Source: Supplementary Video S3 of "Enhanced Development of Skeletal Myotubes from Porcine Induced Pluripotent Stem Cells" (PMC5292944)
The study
The authors treat pig induced pluripotent stem cells with the GSK3B inhibitor CHIR99021, 5-aza-cytidine and an estradiol-activated MYOD1 fusion protein to direct them towards skeletal muscle, then test how far the resulting cells resemble working muscle.

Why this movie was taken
It is one of a set examining calcium signalling in the cultures, unstimulated or given electrical or chemical stimuli. Here, day 6 myotubes from a mechanically quiescent region receive electrical field stimulation (1.0 Hz, 2 ms pulses, about 20 V), introduced about 1 s after recording began. Cells were loaded with the calcium dye Fluo-4 AM and imaged at room temperature in saline by high-speed confocal microscopy (acquired at 27.56 frames/s). Single panel; pseudo-colour heat map from blue (low cytosolic calcium signal) to red and white (high). The printed clock runs from 0.0 to 18.6 s; playback is real time. No scale is given, and the first and last frames carry no stimulus marker.

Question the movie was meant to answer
Does the calcium signal in the myotubes change during electrical field stimulation, and if so, how, when and where?

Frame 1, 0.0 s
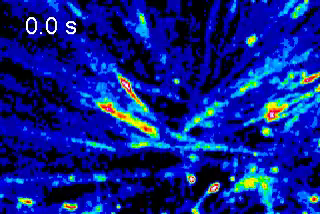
These day 6 cultures hold pig myotubes, long cells formed when myoblasts fuse, running in bundles that converge near the middle of the field, with smaller compact cells among them. In mature skeletal muscle, a field pulse depolarises the membrane and fires a sodium-channel action potential. The voltage sensor Cav1.1 then opens RyR1 on the sarcoplasmic reticulum, calcium floods the cytosol, and SERCA pumps it back within a fraction of a second to seconds. Immature myotubes may also depend on calcium entry and on IP3-driven release. Pulses at 1 Hz, due about 1 s from now, will test whether this coupling has been built: a competent myotube should give one calcium rise per pulse, along its whole length at nearly the same moment.

For now the cells are unstimulated, and most myotubes rest at low cytosolic calcium, including the broad, dim ones in the close-up. A few elongated segments and several small rounded cells read much higher. Fluo-4 reports intensity at one wavelength, so these could be spontaneously active or calcium-overloaded cells, or simply thicker or more dye-laden ones; the rounded ones are probably unfused or stressed cells. A single frame cannot separate a passing transient from a steady high baseline.

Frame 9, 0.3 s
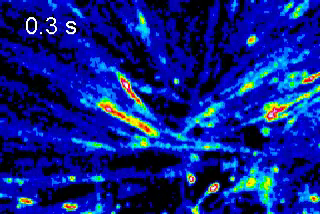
The myotubes are still at rest, as expected before the first pulse: no cell produces a calcium rise that stands out from frame-to-frame flicker, and no wave travels along a fibre. The dim myotubes stay low, with only faint speckle coming and going along them, so this stretch gives a baseline for judging the response.

The bright elongated segments and rounded cells hold nearly the same level and extent for 0.3 s. A twitch-type transient rises within tens of milliseconds and usually starts to decay visibly over a few hundred, so these cells are probably not caught mid-spike. Sustained high calcium, heavier dye loading or greater thickness fits better, although a slow IP3-type wave lasting seconds could look just as flat. The cells also hold their shape and position, consistent with a mechanically quiescent region, so movement is unlikely to be mimicking calcium changes here.

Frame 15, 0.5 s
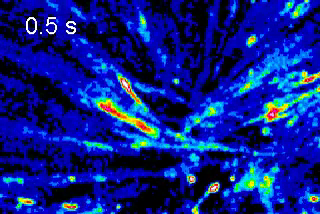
The myotubes remain at rest, with the first pulse still about half a second away, and none produces a calcium rise that outlasts the flicker. The thin myotube running in from the side of the field looks more continuous at 0.5 s than at 0.3 s, but its patches brighten and fade from one frame to the next without order or a travelling front. That is probably detector noise at a low dye signal. Brief local calcium release from the sarcoplasmic reticulum could also flicker, but this recording cannot distinguish it.

The strongly bright elongated segments and rounded cells have now held their level for half a second with no clear decay. This further weakens the idea of a twitch-type transient and favours a steady difference in calcium, dye load or thickness, though a slow wave lasting seconds is still possible. Cells this bright may also have little range left on the heat map to show a further rise, so the dim myotubes should be the better test of the pulse.

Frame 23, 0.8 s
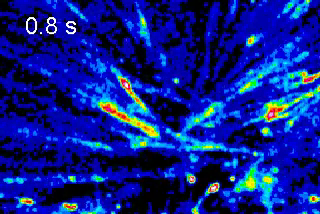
The myotubes are still resting, with the first pulse probably about 0.2 s away. None shows a calcium rise that builds over successive frames or spreads along its length. Faint patches in the broad, dim myotubes and beside the brightest elongated segment come and go in no consistent order, and outlines that look sharper at 0.8 s fall within the same flicker.

The bright segments and rounded cells have now kept their level for the full 0.8 s, so their signal behaves as a standing difference between cells on this timescale.

Resting myotubes presumably hold cytosolic calcium low because SERCA and surface-membrane extrusion balance the leak. With no spontaneous activity seen so far, a rise shared by many myotubes just after 1 s would point to the pulse. The baseline is too short, however, to exclude spontaneous transients that recur every few seconds, so repetition at 1 Hz will be the stronger evidence.

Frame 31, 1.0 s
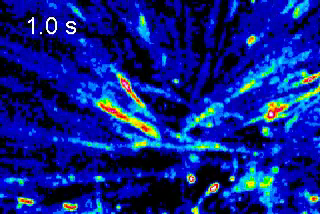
The myotubes have reached the approximate time of the first pulse without a calcium response. No dim myotube lights up along its length and no group of cells brightens together. The long, thin myotube crossing the convergence point looks slightly more continuous at 1.0 s, but its patches have come and gone like this throughout the baseline. The hottest spots within the bright segments also shift only within the flicker.

This does not yet count as a failure to respond, because the onset is known only to about a second and these frames carry no stimulus marker. In mature muscle, release follows the action potential within milliseconds, and Fluo-4 should report it within tens of milliseconds, even at room temperature. A myotube with working coupling should therefore brighten within one to a few frames of the pulse. A rise building over hundreds of milliseconds would instead suggest slower calcium entry or IP3-driven release.

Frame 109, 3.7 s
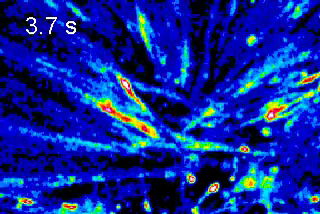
The culture now answers. After staying silent until about 2.7 s, although pulses were due from about 1 s, many myotubes raise cytosolic calcium at almost the same moment. At 2.8 s Fluo-4 brightens from one frame to the next along most of the visible length of the long, thin myotube crossing the convergence point, in narrow myotubes above it and along the brightest elongated segment, with no resolved travelling front. In the thin cell the signal then falls unevenly by about half in roughly half a second. An onset shared by separate cells within about 40 ms suggests that the field excited them together, probably through action potentials that trigger sarcoplasmic reticulum release, with SERCA driving much of the decay.

From about 3.6 s the thin cell and some dim myotubes climb again, but gradually over several frames. Up to 3.7 s this lacks the one-frame onset of a paced transient, so slower release or calcium entry fits it better.

Clearance also differs between cells. Two elongated cells above the convergence point and a compact spot near the thin myotube's far end keep climbing after 2.8 s and stay elevated, suggesting weak clearance or prolonged release or entry. Most rounded cells and many dim myotubes change little, so responsiveness is patchy, perhaps reflecting uneven maturation.

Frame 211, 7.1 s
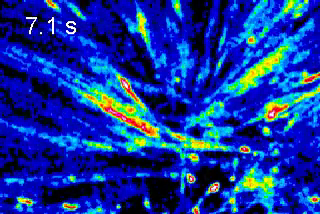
The myotubes now release calcium once per second: abrupt, shared rises occur at 3.8, 4.8, 5.8 and 6.8 s. Each lights the thin myotube along its length, narrow myotubes above the convergence point and parts of the bright segments within about a frame or two, then decays over a few tenths of a second. This regularity in separate cells fits 1 Hz pacing, with action potentials probably triggering sarcoplasmic reticulum release. Some cells respond unequally: a narrow myotube below the convergence point gives a large transient at 3.8 s and only small ones afterwards.

Other cells hold calcium high between beats. The strip alongside the brightest segment rises in steps from 3.8 s and stays up, and a small cell just below the convergence point jumps at 3.8 s and remains bright, so release or entry is probably outpacing SERCA and surface extrusion, which room temperature would slow further.

The largest broad myotube, on the opposite side of the convergence point, behaves differently. It brightens along its whole length within about 0.2 s at 4.5–4.7 s, ahead of the 4.8 s beat, holds a plateau to about 6.1 s and is fading by 7.1 s. Its rapid but off-beat onset suggests a regenerative release of its own, spontaneous or delayed after a pulse. The compact spot near the thin myotube's far end dims at about 6.4 s and recovers by 7.0 s. Many rounded cells stay steady.

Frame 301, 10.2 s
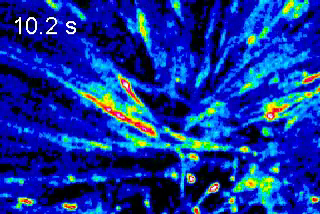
The thin myotube fires one calcium transient per second, at 7.8, 8.8 and 9.8 s, whereas the largest broad myotube has cleared its long elevation. In the thin cell Fluo-4 falls after each rise, then jumps along its length within about a frame, with no resolved front. Together with the rises since 2.8 s this makes an unbroken run at close to 1 s intervals, which strengthens the case for pacing and action potential-triggered release. A narrow myotube above the convergence point brightens on the same beats, and several other myotubes step up more weakly, so the rhythm belongs to a subset of cells rather than to one.

The largest broad myotube falls about halfway to rest by 7.6 s and is near its unstimulated level by 9.1–10.2 s. Because the paced cells kept responding, simple summation of pulses explains its long elevation poorly. A single prolonged release, slowly cleared by SERCA and surface extrusion, fits the fast rise and slow fall; store depletion or failing excitation could also have ended it. The strip beside the brightest segment eases slightly but remains raised, and most rounded cells stay steady.

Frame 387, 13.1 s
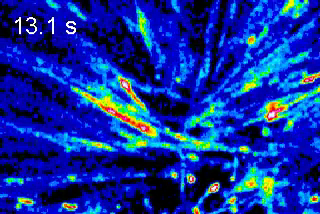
The thin myotube is still following the pacing, with transients at 10.8, 11.8 and 12.8 s, and no broad calcium rise has returned. Their size is steady from beat to beat, so SERCA and surface extrusion roughly balance each pulse's release. The signal does not fall fully to its unstimulated level between beats, however, so clearance is probably incomplete within a second.

At 12.8 s the thicker part and the tapering outer part brighten within a frame or so of each other. This leaves no resolved front, as expected if an action potential covers the whole cell within the frame interval and calcium is released along it.

At the same beat a narrow myotube above the convergence point brightens strongly, and the strip beside the brightest segment and a branched cell cluster below it brighten modestly. Their shared timing favours a common field stimulus over independent spontaneous firing. The compact spot near the thin myotube's far end had dimmed by about 12.6 s and also jumps with this beat, so it can respond to a pulse. The broad myotubes stay below their 7.1 s level, and most rounded cells remain steady.

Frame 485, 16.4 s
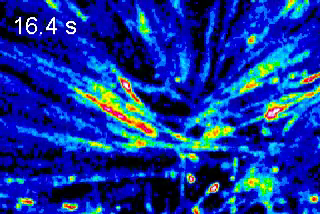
The thin myotube still releases calcium with every beat, at 13.8, 14.8 and 15.9 s, while the largest broad myotube beyond the convergence point passes through a second long rise. In the thin cell Fluo-4 jumps in the outer taper and thicker part together, within the time resolved here, then mostly fades before the next beat as calcium is cleared.

The broad myotube climbs from about 13.5 s, with small steps on the 13.8 and 14.8 s beats, peaks near 15.0 s and has lost about half of this rise by 16.4 s. Its first rise took about 0.2 s; this one takes more than a second, so release is probably less explosive or opposed by more clearance. A patch just beyond the convergence point rises at about 14–14.7 s and stays up. The recovery argues against permanent store depletion or lost excitability. It suggests repeated cycles of release or entry and reuptake, whose trigger is unclear although the small steps suggest that pulses add to them. The strip beside the brightest segment also climbs somewhat, while most rounded cells are little changed.

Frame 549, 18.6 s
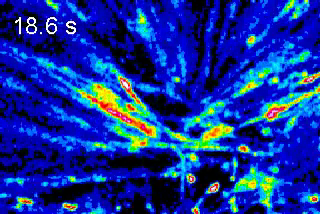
The thin myotube still couples excitation to calcium release near the end of the recording, with transients at 16.9 and 17.9 s. At the second, Fluo-4 is low at 17.8 s, rises along most of its length by 17.9 s with no resolved front, and has mostly faded by 18.2–18.3 s. Clearance that fast probably reflects SERCA refilling the store. From 2.8 to 17.9 s it has given sixteen consecutive rises about 1.01 s apart with none missed, which strongly supports pacing and shows no loss of excitability over this period.

The compact spot near its far end is low at about 16.7–17.6 s, jumps with the last transient and stays high at 18.6 s, so it probably clears calcium more slowly or releases it for longer.

Longer-lasting calcium changes follow their own course. The largest broad myotube has lost much of its second rise, while the patch beyond the convergence point keeps rising and the strip beside the brightest segment is somewhat higher. Most rounded cells remain steady, so the paced response is confined to a subset of cells, covering about a quarter of the imaged area.

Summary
In mature muscle, a pulse fires an action potential, Cav1.1 opens RyR1, the sarcoplasmic reticulum releases calcium, and SERCA pumps it back. The movie shows only the calcium, so this machinery is inferred here. Until about 2.7 s the myotubes rested, while a few bright segments and rounded cells held steady signals, probably standing differences in calcium, dye or thickness. From 2.8 s the thin myotube crossing the convergence point gave sixteen consecutive transients, the last at 17.9 s, about 1.01 s apart. Each rose along its length within a frame or two, fell by half in about 0.2–0.3 s, and stayed slightly above the original baseline before the next. A narrow myotube above the convergence point did the same, and other cells stepped up more weakly on the same beats.

Other changes lasted for seconds. The largest broad myotube rose abruptly at about 4.5–4.7 s, between beats, held to about 6.1 s, was near rest by 9–10 s, then rose gradually to a second peak at 15.0 s and faded. By 18.6 s the strip beside the brightest segment and a patch beyond the convergence point were strongly raised. Most rounded cells stayed steady.

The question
Yes, the calcium signal changes, in two ways. First, about a quarter of the imaged area gives fast rises locked to a 1.01 s rhythm, clearest in the thin myotube at 2.6–2.8, 9.7–9.8, 15.7–15.9 and 17.8–17.9 s. Steady rounded cells and the absence of movement argue against a light artefact or contraction. The regularity matches pacing: whole-field intervals were 0.98–1.02 s, whereas in the companion recording of spontaneously active myotubes they wandered between about 0.9 and 1.7 s. Synchrony with 1 Hz pulses is also known in C2C12 myotubes (PMC3534077). Second, longer elevations affect other myotubes. The kymograph, through separate myotubes, shows a sustained rise from about 3.7 s with some brighter pulses roughly 1 s apart. Without pulse markers, a longer unstimulated baseline or a recording after pacing stops, the one-to-one match rests on rhythm, and the longer rises cannot be proved to be evoked.

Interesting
1. The first response comes at 2.8 s, although stimulation was introduced near 1 s. Run backwards, the rhythm predicts a beat near 1.7 s, and no cell responds then. Either pulses began later than stated, or one or two early pulses failed to excite the cells. That so many cells start together favours a late start, with low to moderate confidence. Recording the pulses alongside Fluo-4 would decide.

2. The largest broad myotube has two episodes with different onsets: about 0.2 s and off-beat the first time, over a second the next. The kymograph band is also higher at about 4–8 and 14–17 s. The IP3-type slow signal described in other myotubes peaks 60–100 s after depolarisation and is mostly nuclear (PMC4827232), so it fits these rises poorly. Bursts of store release with slow clearance, some perhaps triggered or boosted by pulses, are more likely but unproved. The pattern is well supported, the mechanism speculative. Longer recordings with and without pacing, a ryanodine- or IP3-receptor blocker, and calcium-free saline would test it.

3. The compact spot near the thin myotube's far end jumps with some beats, as at 2.8, 12.8 and 17.9 s, but then stays bright for seconds while the myotube decays. It could be a swelling with weak clearance or a separate cell in contact that responds only to some pulses. Its different decay is clear, its identity unknown. Membrane and nuclear labels, then SERCA inhibition, would help.

